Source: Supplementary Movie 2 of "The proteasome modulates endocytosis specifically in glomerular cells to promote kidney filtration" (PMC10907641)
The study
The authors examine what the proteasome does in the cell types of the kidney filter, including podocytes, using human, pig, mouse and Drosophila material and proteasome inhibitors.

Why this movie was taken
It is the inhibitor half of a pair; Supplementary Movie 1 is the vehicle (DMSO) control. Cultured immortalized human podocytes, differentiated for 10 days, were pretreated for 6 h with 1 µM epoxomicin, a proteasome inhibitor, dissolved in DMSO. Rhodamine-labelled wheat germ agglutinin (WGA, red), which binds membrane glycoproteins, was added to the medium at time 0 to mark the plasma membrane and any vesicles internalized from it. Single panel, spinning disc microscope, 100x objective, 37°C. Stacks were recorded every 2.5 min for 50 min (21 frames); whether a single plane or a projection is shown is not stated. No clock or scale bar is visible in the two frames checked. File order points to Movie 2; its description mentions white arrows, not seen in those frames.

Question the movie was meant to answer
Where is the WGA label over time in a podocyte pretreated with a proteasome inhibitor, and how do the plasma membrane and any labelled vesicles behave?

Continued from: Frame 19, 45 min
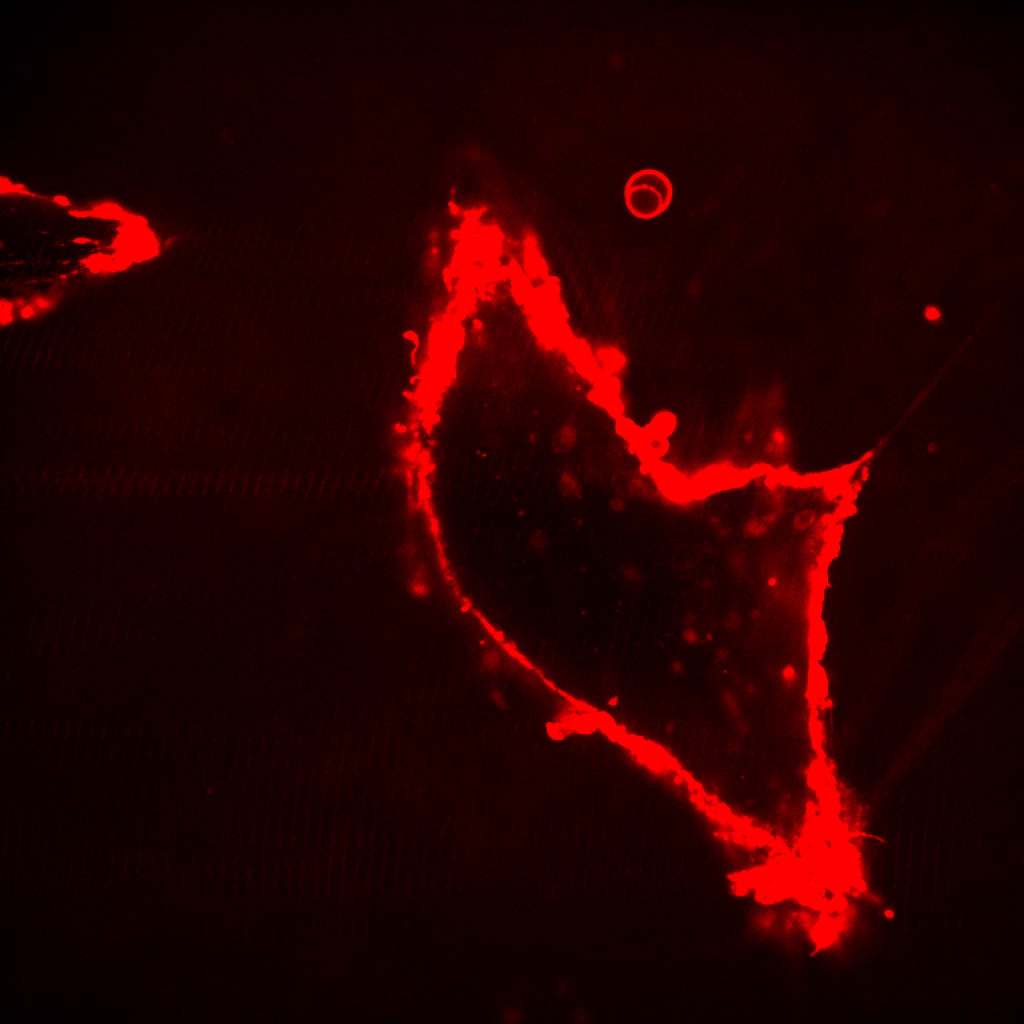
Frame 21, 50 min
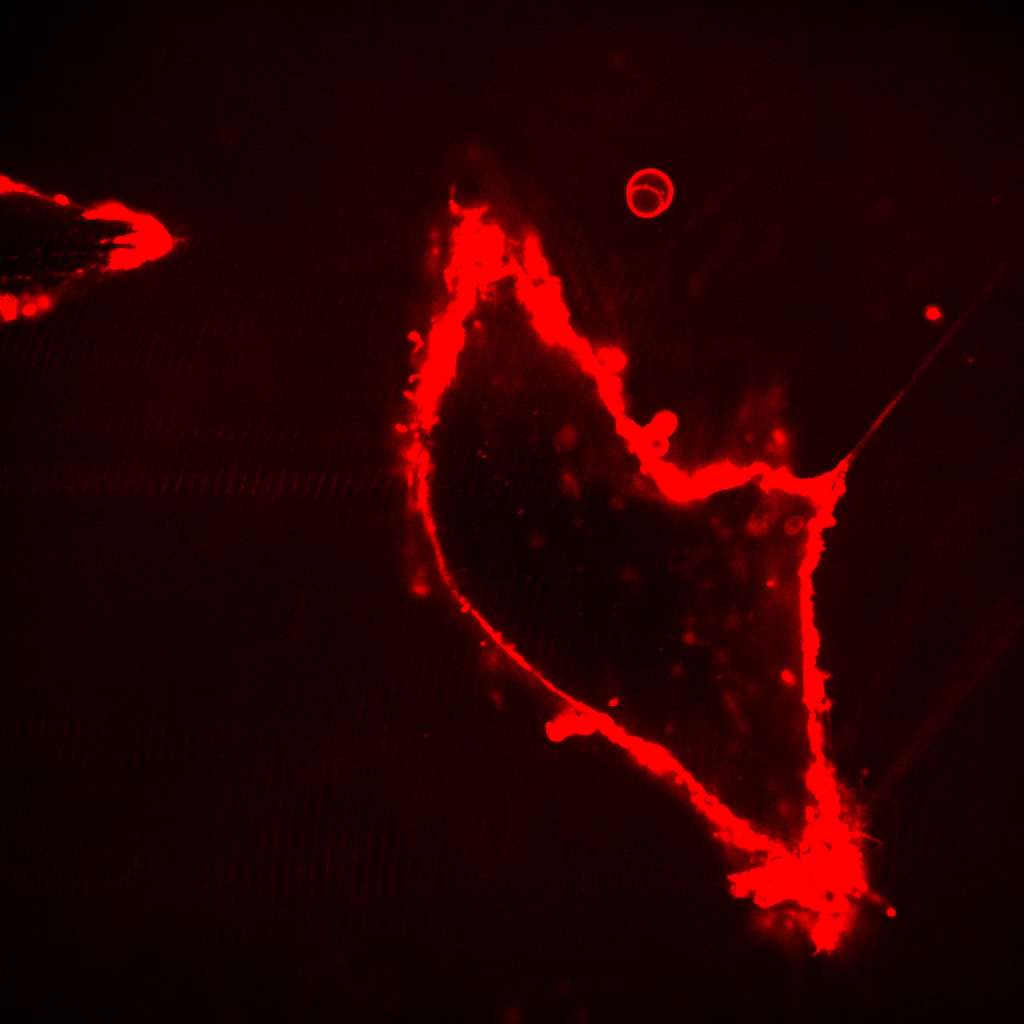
The podocyte is now retracting its upper corner, so the slip noted at 45 min was the start of a reversal. The corner withdraws steadily while its process stays straight and becomes longer and brighter. This suggests that the distal anchor still holds as membrane is drawn out into a retraction fibre, although focus could add to the brightness. The adjoining flank also moves inward, so contraction or loss of adhesion probably extends beyond the corner. Meanwhile, the neighbour's tip keeps advancing toward the podocyte, showing that it can still extend.

Inside, a WGA-positive ring shifts with the corner while most dots stay nearly still. The ring may be tethered to nearby cortex or be part of the surface membrane. After 50 min, label remains overwhelmingly at the plasma membrane, with few candidate vesicles and no clear accumulation. In the vehicle movie the podocyte's interior holds about three times as many distinct dots per area by 50 min, and most of them shift between frames. Sparse net uptake with low mobility therefore fits an effect of epoxomicin, but with one main cell per condition, possibly at different planes, rapid recycling or cell-to-cell variation could also contribute.

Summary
Podocytes renew their surface by internalizing glycoproteins, then recycling or degrading them, while cortical tension and adhesion set their shape. Proteasome activity can affect both through ubiquitin-dependent sorting and protein turnover. At 0 min, WGA densely coats the podocyte and its interior is darker than the medium. By 8 min, faint bodies and small dots are visible inside, and the far flank has drawn inward, leaving labelled remnants outside. Between 13 and 29 min, three thin processes are lost, with slackening before recoil in at least two, probably because anchors or fibres failed. The upper corner is drawn outward along its remaining process until about 37 min, then slips by 45 min and retracts by 50 min. Meanwhile, the neighbour-facing margin gathers into a thicker, folded band by 21 min, then thins and bows outward while new protrusions form beside the notch and on that margin. Label stays mainly on the surface, and distinct interior dots show little net build-up after the first minutes. The neighbouring cell's tip loses label early, has probably drawn back by 16 to 21 min, and advances again from 37 to 50 min, so these cells are still remodelling.

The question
WGA remains overwhelmingly at the plasma membrane from 0 to 50 min, where much of the label stays saturated. The membrane is active: the far flank retracts (0 to 8 min), processes break (21 and 29 min), the neighbour-facing margin smooths (29 to 37 min) and the upper corner withdraws (50 min). Candidate vesicles appear by 3 to 8 min, then remain few and mostly stationary, at roughly ten distinct dots. In the vehicle-treated podocyte of Movie 1, distinct dots rise to about a hundred by 21 min and then persist, reaching about three times the density seen here by 50 min, and most shift between frames; label along its broad edge visibly dims. Sparse, less mobile uptake is therefore the best reading and agrees with an effect of epoxomicin. Proteasome inhibition also reduced viral entry by endocytosis in endothelial cells [PMC3355089]. The comparison rests on one main cell per movie, differing in shape and perhaps focal plane, and saturation could hide vesicles near the surface. No transfer from surface to interior is resolved, so internalization of individual bodies remains unproven.

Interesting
First, a few interior bodies hold position from 8 to 50 min and many more from 29 min, much like the remnants left outside the far flank. They may be large, stalled vesicles or membrane attached to the substrate beneath the cell. Confidence in the persistence is moderate, in its cause low. Orthogonal views, an acid or competing-sugar wash and EEA1 or LAMP1 markers would test this.

Second, processes fail one after another while the upper one stays straight, and its corner later retreats. Load may shift to the surviving anchor as adhesions weaken. I am confident of the breakages, but not of the load transfer. Laser cutting, traction force microscopy and paxillin imaging, with and without epoxomicin, would test it.

Third, the neighbour-facing margin thickens into a folded band by 21 min, then changes to a thin, outward-bowed edge by 37 min. The cell may be spending folded membrane reserves, or WGA may alter its cortex; in endothelial cells WGA moves F-actin to the cortex within 30 min [PMC5953990]. Confidence in the flattening is moderate, in the cause low. Membrane tension measurements and a non-crosslinking membrane dye would separate these.

